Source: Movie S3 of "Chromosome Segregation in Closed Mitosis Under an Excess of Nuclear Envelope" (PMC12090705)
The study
Budding yeast (Saccharomyces cerevisiae) divide without dismantling the nuclear envelope. The authors deplete Nem1, a regulator of lipid metabolism and nuclear envelope size, with an auxin degron (nem1-aid*, auxin IAA added), and examine chromosome segregation, especially the right arm of chromosome XII, which carries the ribosomal DNA.

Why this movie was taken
To follow the chromosome XII arm and vacuoles together in living Nem1-depleted cells around anaphase. Panels, left to right: transmitted light (T-PMT); Hta2-mCherry, chromatin (red); TetR-YFP (green), a bright spot at the tetO array marking the chromosome XII right-arm telomere over a diffuse nucleoplasmic signal; Blue CMAC, vacuole lumen (cyan); merge. Asynchronous cells were stuck to concanavalin A-coated wells in synthetic complete medium and imaged by Airyscan confocal microscopy, typically one focal plane every 5 min. The printed clock runs from 0 to 120 min over 25 frames. Scale bar length is not stated.

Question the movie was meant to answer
How do the chromatin, the chromosome XII telomere spots and the vacuoles move and lie relative to one another over time in cells lacking Nem1?

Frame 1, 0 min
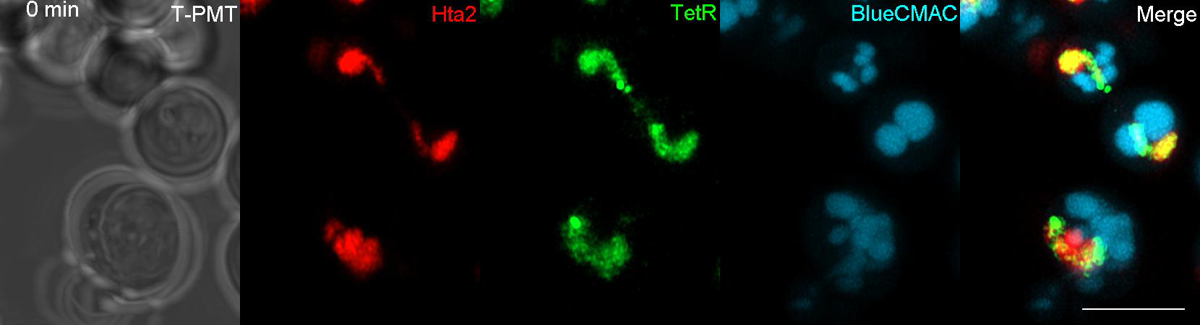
Budding yeast segregates its chromosomes inside an intact nucleus: the spindle elongates within the envelope, which must stretch through the bud neck. The right arm of chromosome XII is normally among the last to separate, because its long, repetitive rDNA must be compacted and its sisters disentangled. Nem1, with Spo7, activates the lipin Pah1, which diverts phosphatidic acid away from membrane phospholipid. Depleting Nem1 therefore leaves excess nuclear envelope, which in other work expands as flares in the nucleolar region [PMC10298490]. The movie asks how chromatin and the arm's telomeres behave in such nuclei, which share the cell with vacuoles.

The upper mother-bud pair is already in anaphase. Hta2 forms two separated masses with thin tails pointing toward each other, probably trailing chromosome arms, while faint TetR between them suggests the nucleoplasm is still connected. Bright TetR dots sit at the tip of the upper tail, and a dense TetR patch marks the inner tip of the lower one. Sister chromosome XII telomeres have therefore probably begun to part, although the lower patch is not a clean spot in this plane. Vacuole lobes press against both nuclei.

The large lower cell has one undivided chromatin mass, curved along clustered vacuoles, and weak vacuole signal beside it probably lies in an out-of-focus bud. TetR extends past Hta2 at both ends, which could mean chromatin-poor nucleoplasm, perhaps nucleolus or expanded envelope; but this cell was moving while the image was taken, so the offset may be motion between channels. The brightest TetR patch, at one end, may include the telomere spot.

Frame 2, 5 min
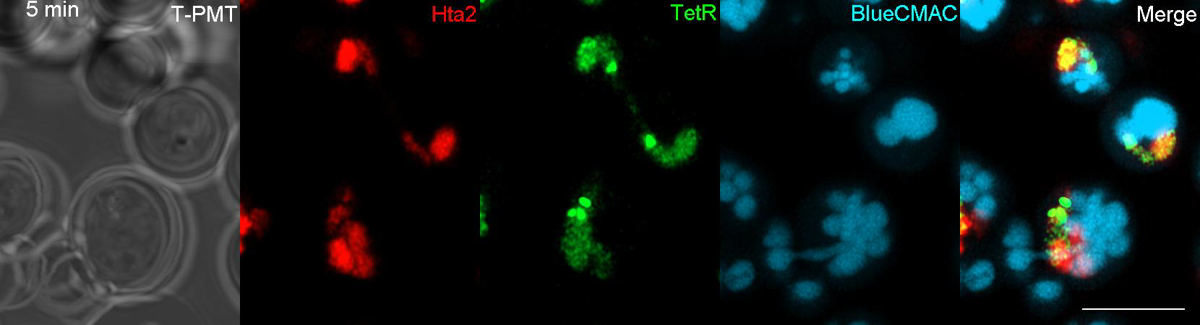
The upper pair holds its chromosome XII telomeres apart, so the ends of the sister arms have disjoined. One bright TetR spot lies at the inner edge of each chromatin mass; the dense TetR patch at the lower nucleus's inner tip at 0 min suggests that they were already parting then. Both nuclei keep an Hta2 tail reaching toward the neck, the upper one curving away from its bulk, so the trailing arms have separated without recoiling to their poles. A faint TetR thread still joins the two, suggesting nuclear division is unfinished. Excess envelope has not blocked disjunction here. The lower nucleus remains bent around its large vacuole.

The large cell's chromatin is still undivided, with discrete TetR spots clustered toward one end, perhaps replicated sister telomeres, though the cell is still shifting and a focus change could have revealed them. Its vacuole extends a thin tubule to small vacuoles alongside, which sit in their own faint cytoplasmic haze and so probably belong to a bud. This resembles the segregation structures that Myo2 and Vac17 pull into buds, and would mean vacuole inheritance precedes chromosome segregation.

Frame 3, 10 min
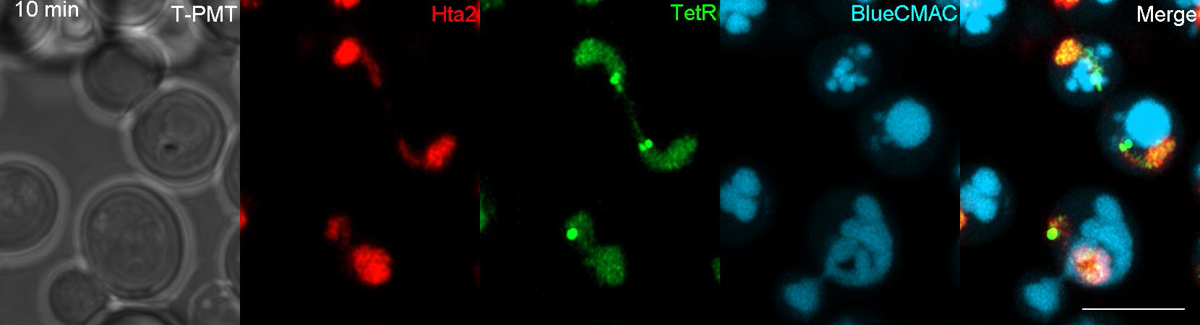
The large cell is placing its nucleus for division while its bud already holds vacuole. The small bud is now in focus, and the mother vacuole tapers through the neck into it, supporting inheritance before chromosome segregation. Most Hta2 has gathered into a rounded mass near that neck, with the vacuole curved around it. A smaller, dimmer chromatin lobe stays behind, tipped by a single TetR spot, so the chromosome XII telomere lies well away from the bulk. This matches the rDNA-bearing nuclear protrusions, associated with the chromosome XII telomere, described in other Nem1-depleted cells before anaphase [PMC9375157]; no rDNA marker confirms it here. The earlier cluster of spots may have merged or left focus, and the cell has shifted, so part of this rearrangement could be a change of view.

The upper pair keeps its telomeres apart, at the tips of long Hta2 tails joined by a TetR thread. The tails have persisted since the first frame, and nuclear division still looks incomplete.

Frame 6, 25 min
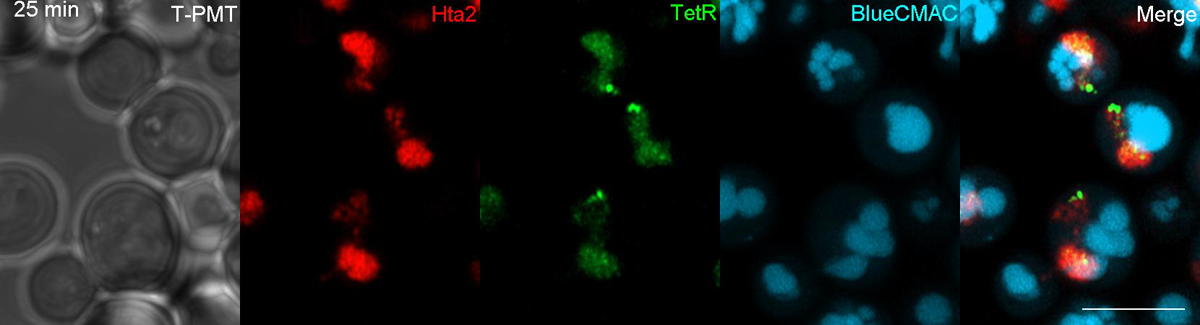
The large cell's chromosome XII arm now appears to loop far from the bulk chromatin. At 20 min weak Hta2 outlined a ring beyond the main mass, with two TetR spots at its far edge, probably replicated sister telomeres. At 25 min the ring has become a diffuse lobe still tipped by telomere signal. The hollow is probably nucleolus with the rDNA arm around it: it holds only cytoplasmic levels of CMAC, so no vacuole fills it, and in a companion recording of another Nem1-depleted cell the nucleolar protein Net1 fills a similar dim Hta2 loop. In drug-arrested cells, by contrast, vacuole usually occupies the space under the loop [PMC9375157]. The bulk stays near the neck, and a faint Hta2 wisp toward the bud may be the start of nuclear entry. The vacuole connection through the neck was not visible at 15–20 min, but a mother lobe tapers toward the neck again at 25 min, so inheritance may be continuing.

In the upper pair, the telomeres were already drawing together at 15 min and nearly met near the neck at 20 min. The two chromatin masses also came about a quarter closer between 15 and 20 min, as expected if the spindle disassembled, although a tilt could contribute. By 25 min the telomeres lie further apart again and no TetR thread is visible, so the nuclei have probably separated. Chromatin tails persist, so telomere separation has not brought prompt recoil.

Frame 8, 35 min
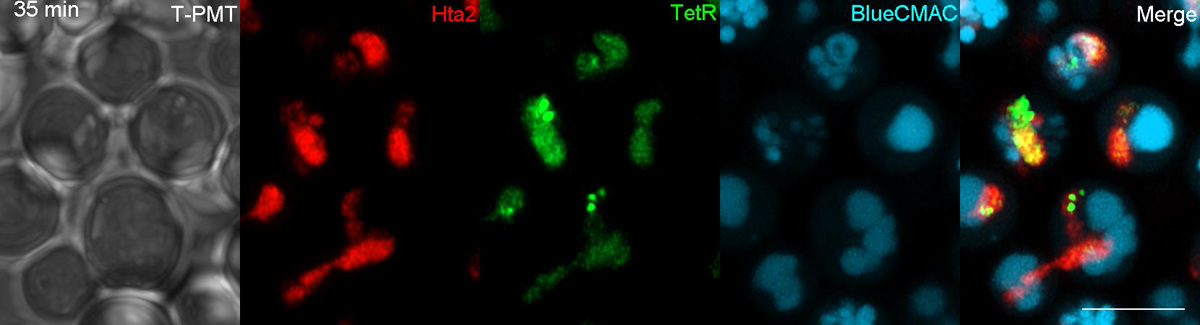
The large cell has entered anaphase. At 30 min its bulk chromatin was still compact on the mother side of the neck; by 35 min Hta2 stretches through it into the bud. Nucleoplasmic TetR follows the same path, consistent with spindle elongation pulling one continuous nucleus through the neck. The chromosome XII telomeres have not followed: two or three TetR spots remain deep in the mother, at the tip of a Hta2 stalk pointing away from the neck. Centromeres lead in anaphase, so the long rDNA-bearing arms are probably trailing, but the spots' count and separation in one plane cannot show whether the sisters are resolved. The mother vacuole's taper toward the neck, still present at 30 min, is gone as chromatin occupies that passage.

The upper pair retains its chromatin extensions beside the vacuoles, so this shape outlasts division; its telomere spots come and go, probably with focus. The strongly TetR-positive cell newly beside them drifted in and was not born here.

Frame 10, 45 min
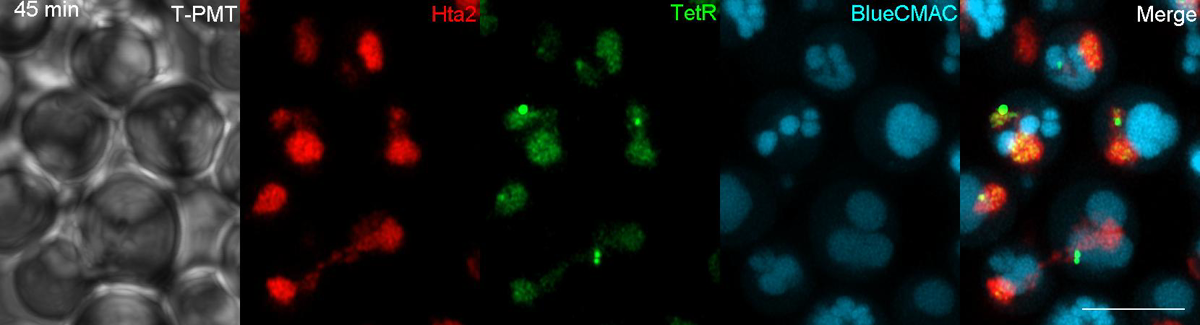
The large cell has moved into late anaphase and is now reeling in its trailing chromosome XII arms. At 35 min the telomeres stood deep in the mother on a Hta2 stalk pointing away from the neck; by 40 min the stalk had shortened to a stub, and at 45 min the TetR spots lie at the bridge near the mother chromatin. The arms were probably drawn in as the poles separated, helped by condensin-driven compaction. The closely stacked spots all remain on the mother side, so no telomere has visibly crossed to the bud. The rest is far ahead: one compact Hta2 mass sits at the bud's far side, connected by a thin, beaded bridge that probably contains stretched arms, while faint TetR suggests continuous nucleoplasm. Mother vacuole lobes have rearranged around the chromatin.

In the neighbour that drifted in, chromatin now resolves into a main mass and a smaller lobe tipped by a telomere spot, with vacuoles alongside. Its nucleoplasmic TetR has fallen by about a third in 10 min while its Hta2 stayed equally bright, so the reporter is probably photobleaching, as it did in the resident nuclei earlier, rather than leaving the nucleus.

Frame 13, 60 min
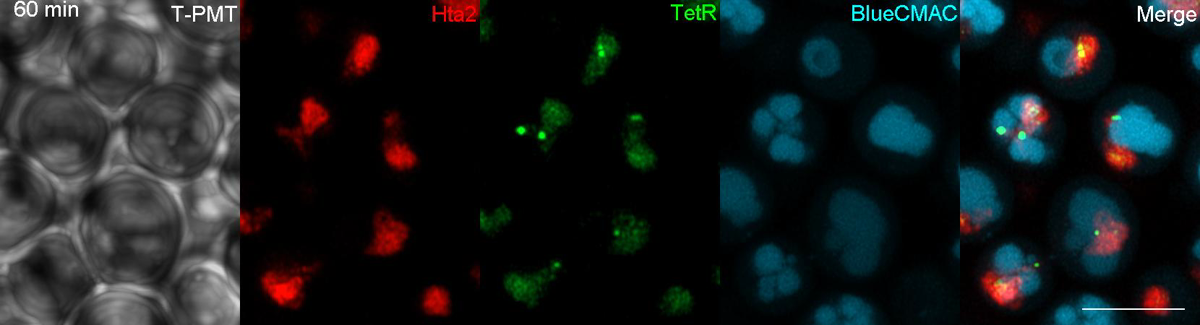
The large cell has separated its chromosome XII telomeres and cleared its visible anaphase bridge, even with Nem1 depleted. Its stacked TetR spots had all sat on the mother side at 45 min; by 50 min one closely spaced set had reached the bud neck, midway along the bridge, while other spots lay at the mother chromatin. At 55 min the travelling set lay inside the bud. Such a split means the distal sister arms have come apart, probably after condensin and topoisomerase II resolved their last links. By 55 min neither Hta2 nor TetR bridged the gap, consistent with completed nuclear separation, although a thin connection outside the plane could be missed. The mother chromatin is now compact with its telomere close by, seated in a vacuole notch. The bud nucleus still has a telomere-tipped tail pointing back toward the neck, so recoil there is slower.

In the earlier-dividing pair, the upper nucleus has drawn its telomere spots into the bulk chromatin, although a wedge of Hta2 and TetR still spreads over its vacuole; its sister keeps the telomere at the far end of an extension. Arm recoil and nuclear rounding can thus come apart. The drifted-in cell shows two well-separated spots near branching chromatin threaded among vacuole lobes; its cell-cycle stage is unclear.

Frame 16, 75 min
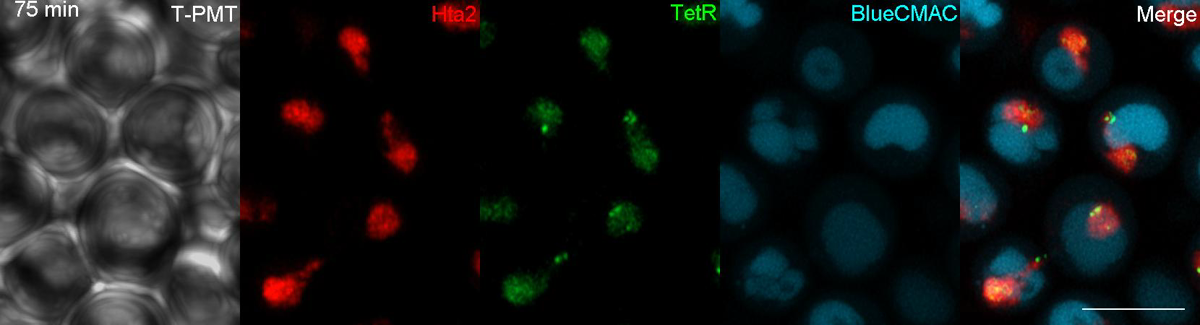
The two daughter nuclei of the large cell's division are now behaving differently. The mother nucleus has rounded up: its chromosome XII telomere spots briefly sat on a short protrusion at 65 min, then returned to the chromatin edge by 70 min. The bud nucleus keeps a narrow Hta2 tail tipped by telomere signal for the whole interval, so recoil there is not merely slow; it has not happened. With no bridge visible since 55 min, sister linkage is an unlikely cause. The arm is more likely housed in a persistent extension of the excess envelope, perhaps with the nucleolus. The one or two dots at its tip cannot be counted as sisters in one plane.

The mother's lobed vacuole became a single round profile by 70 min, probably through lobe fusion.

The drifted-in cell's chromatin tail, threaded between vacuole lobes at 65–70 min, is shorter at 75 min, with its spot nearer the main mass. In the older pair, the lower nucleus remains extended, its telomere signal at the far end, and its vacuole now indents around the chromatin.

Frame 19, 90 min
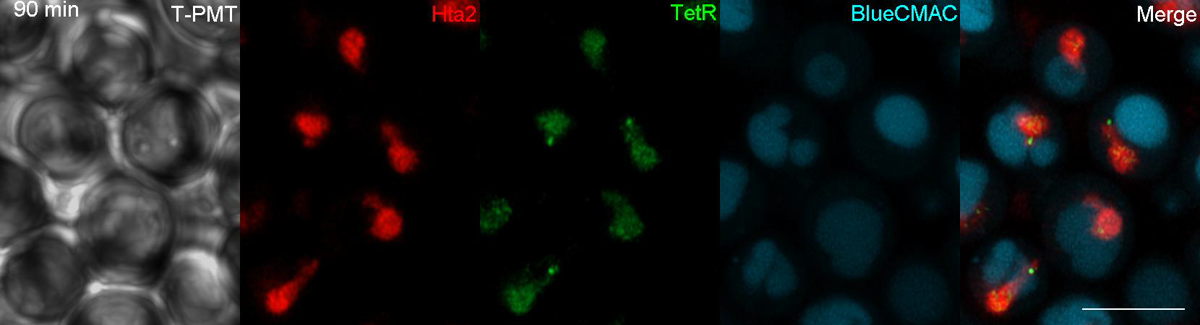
The mother nucleus of the large cell has not settled into a stable round shape. By 85 min its compact Hta2 mass had spread toward the vacuole, with a telomere spot inside the spread region. At 90 min a small chromatin hook projects over the vacuole, and diffuse TetR extends along it. An extension can thus reappear after division, probably because spare envelope lets chromatin re-enter a lobe, although the focal plane also shifted. The telomere does not sit at this hook's tip, so other chromatin can occupy an extension. The bud nucleus keeps its long tail, but at 80–85 min its telomere spot lay partway back, with Hta2 reaching beyond it; at 90 min the spot is nearer the tip again.

In the older pair, the vacuole lost its notch by 80 min and became rounder, yet the lower nucleus stayed extended alongside it. That indentation is thus not needed to maintain the nuclear shape, though vacuole contact could still guide it. The upper nucleus also tapered along its vacuole through 85 min, then shortened.

In the drifted-in cell, the telomere moved out on a short Hta2 tail between vacuole lobes at 85 min, then lay closer to the bulk at 90 min. This suggests a mobile arm rather than steady recoil.

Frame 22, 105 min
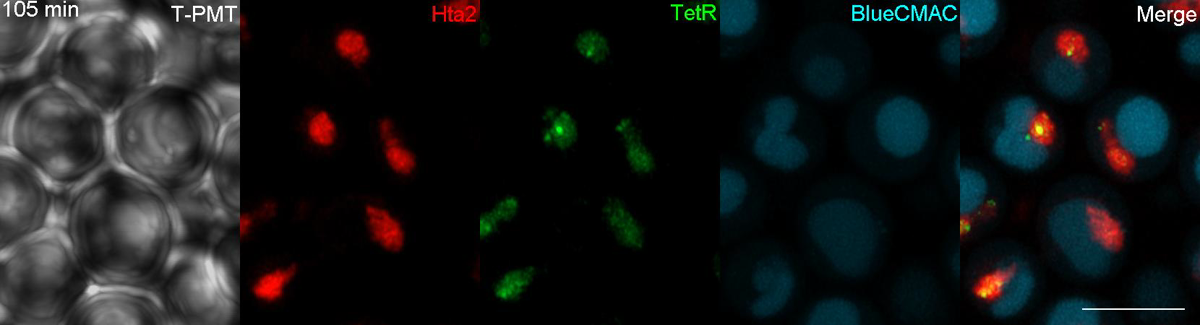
The bud nucleus born from the large cell's division has at last gathered in its chromosome XII telomeres, about 40 min after the bridge disappeared. A TetR spot lay near the end of its long tail at 90 min, but by 95 min several spots lay within or at the edge of the bulk. A thin Hta2 tail persisted without a bright tip until 100 min, then became a short taper by 105 min. Recoil here was thus delayed rather than abolished, although the bud's chromatin shifted position at 95 min, so a change of view could exaggerate the suddenness. The telomere signal leaving before the tail suggests that other chromatin can occupy the nuclear extension.

The mother's hook has merged into a broader, elongated mass beside its vacuole. In the drifted-in cell, two spots appeared at the chromatin edge at 95 min, and the brightest signal now lies inside a compact mass; they may be replicated sisters. In the older pair, the upper nucleus has become compact, with at most a thin Hta2 thread left beside its vacuole, while its sister stays stretched along its own vacuole with telomere signal still at the far end. Nuclei born from the same division therefore recover at very different rates.

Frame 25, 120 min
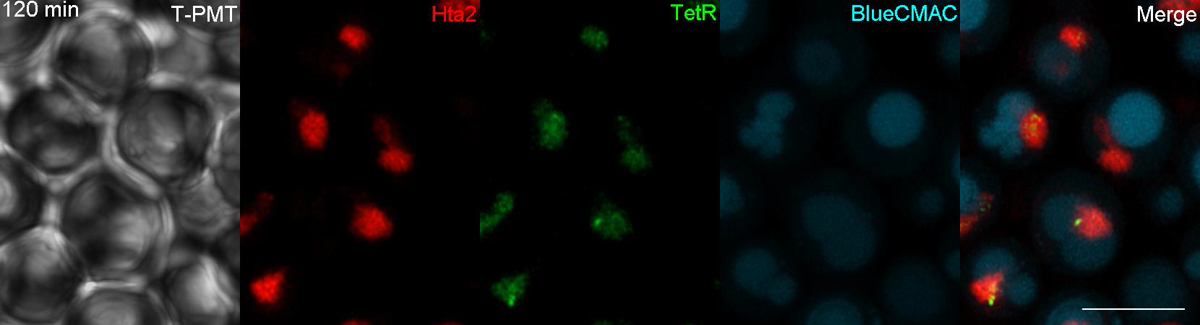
The large cell's mother nucleus has drawn back into a compact mass. Its Hta2 was elongated along the vacuole at 105 min but rounded by 110 min, and a chromosome XII telomere spot has stayed at or near the vacuole-facing edge since. The bud nucleus also lost its taper by 110 min, and its telomeres have shifted around the bulk without re-forming a long tail. Delayed arm recovery therefore looks sustained in both daughters.

The older pair's lower nucleus still has a bulk and a fainter Hta2 lobe along its smooth, round vacuole, about two hours after it was seen in anaphase; TetR fills that lobe too, so it is a true nuclear extension. Its sister stays compact. A faint Hta2 haze over that sister's vacuole carries no detectable TetR, so it is probably out-of-focus or vacuolar signal rather than a new lobe. Retained excess envelope probably lets one nucleus stay extended without unresolved sister arms.

In the drifted-in cell, the vacuole shows more, smaller lobes, suggesting fission or a changed plane. Its telomere briefly reached the chromatin's outer edge at 115 min, away from the vacuole, so vacuole contact does not fix telomere position.

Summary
Yeast divides inside an intact nucleus. Depleting Nem1 should leave Pah1 underactive and produce excess nuclear envelope. In the upper pair, already in anaphase at 0 min, the chromosome XII telomeres were clearly apart by 5 min and probably parting earlier. They nearly met at 20 min, as the two chromatin masses came about a quarter closer, probably at spindle breakdown, then separated again. The nucleoplasmic thread was gone by 25 min. The large cell's bud received vacuole by about 10 min, while its telomeres lay on a dim chromatin lobe far from the bulk. Chromatin entered the bud at 35 min with the telomeres still deep in the mother. They reached the bridge by 45 min; one set was at the neck by 50 min and in the bud by 55 min, when no bridge was visible. Segregation thus went ahead, with the arm trailing, but nuclei recovered unevenly. The mother nucleus re-extended around 85–105 min, and the bud nucleus kept a tail until about 105 min. Both were compact from 110 min. In the older pair, one nucleus was compact by about 95 min while its sister remained extended at 120 min. Retained envelope probably allows these extensions.

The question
The movie answers it partly. The telomere spots repeatedly lie at or near the tips of chromatin extensions, before anaphase (25 min), during it (0 and 35 min) and after it (90 min). In the large cell they follow the bulk chromatin, then separate (45–50 min). Chromatin lies along or between vacuole lobes (25, 45, 90 min), but extension does not track vacuole shape: one nucleus stays extended after its vacuole rounds (80–120 min). Vacuoles may guide nuclear shape; the movie does not show that they cause it. Single planes, few cells, no envelope or nucleolar marker and no Nem1-containing control prevent attributing lobes or delays to Nem1 loss; the two companion movies are also of Nem1-depleted cells.

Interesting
1. Telomere and chromatin tail came apart. The bud nucleus's spot lay short of its Hta2 tip at 80–85 min and left the tail by 95 min, but chromatin stayed there until about 100 min; the mother's hook at 90 min had no telomere at its tip. Other chromatin may occupy the extension, or spots lost focus. Confidence is moderate. Fast z-stacks with envelope and nucleolar markers, plus a second chromosome arm tag, would test this.

2. The telomere-tipped lobe preceded anaphase (10–30 min) and looked ring-like at 20 min, with no vacuole in the hollow. Net1 fills a similar lobe in a companion recording, and other Nem1-depleted cells form rDNA-bearing protrusions [PMC9375157]. The rDNA arm may therefore loop around nucleolus in expanded envelope, so part of its lag could be positional. Confidence is high for the lobe, moderate for the loop, low for the lag. Label the nucleolus and rDNA in this strain, then compare lobe length with segregation timing, with and without auxin.

3. Vacuoles consolidated in several cells: the large mother's lobes became one profile by 70 min, and the upper pair's vacuoles also simplified by 90 min, while the new bud's and the drifted-in cell's stayed lobed. Lipin-pathway mutants have impaired vacuole fusion and fragmented vacuoles in other work [PMC10298490], so fusion may persist after Nem1 depletion. CMAC dimmed to less than half, which hides small lobes, and focus or imaging stress could contribute. Confidence is moderate. Follow a vacuole-membrane marker in three dimensions with Nem1-containing and pah1Δ controls.

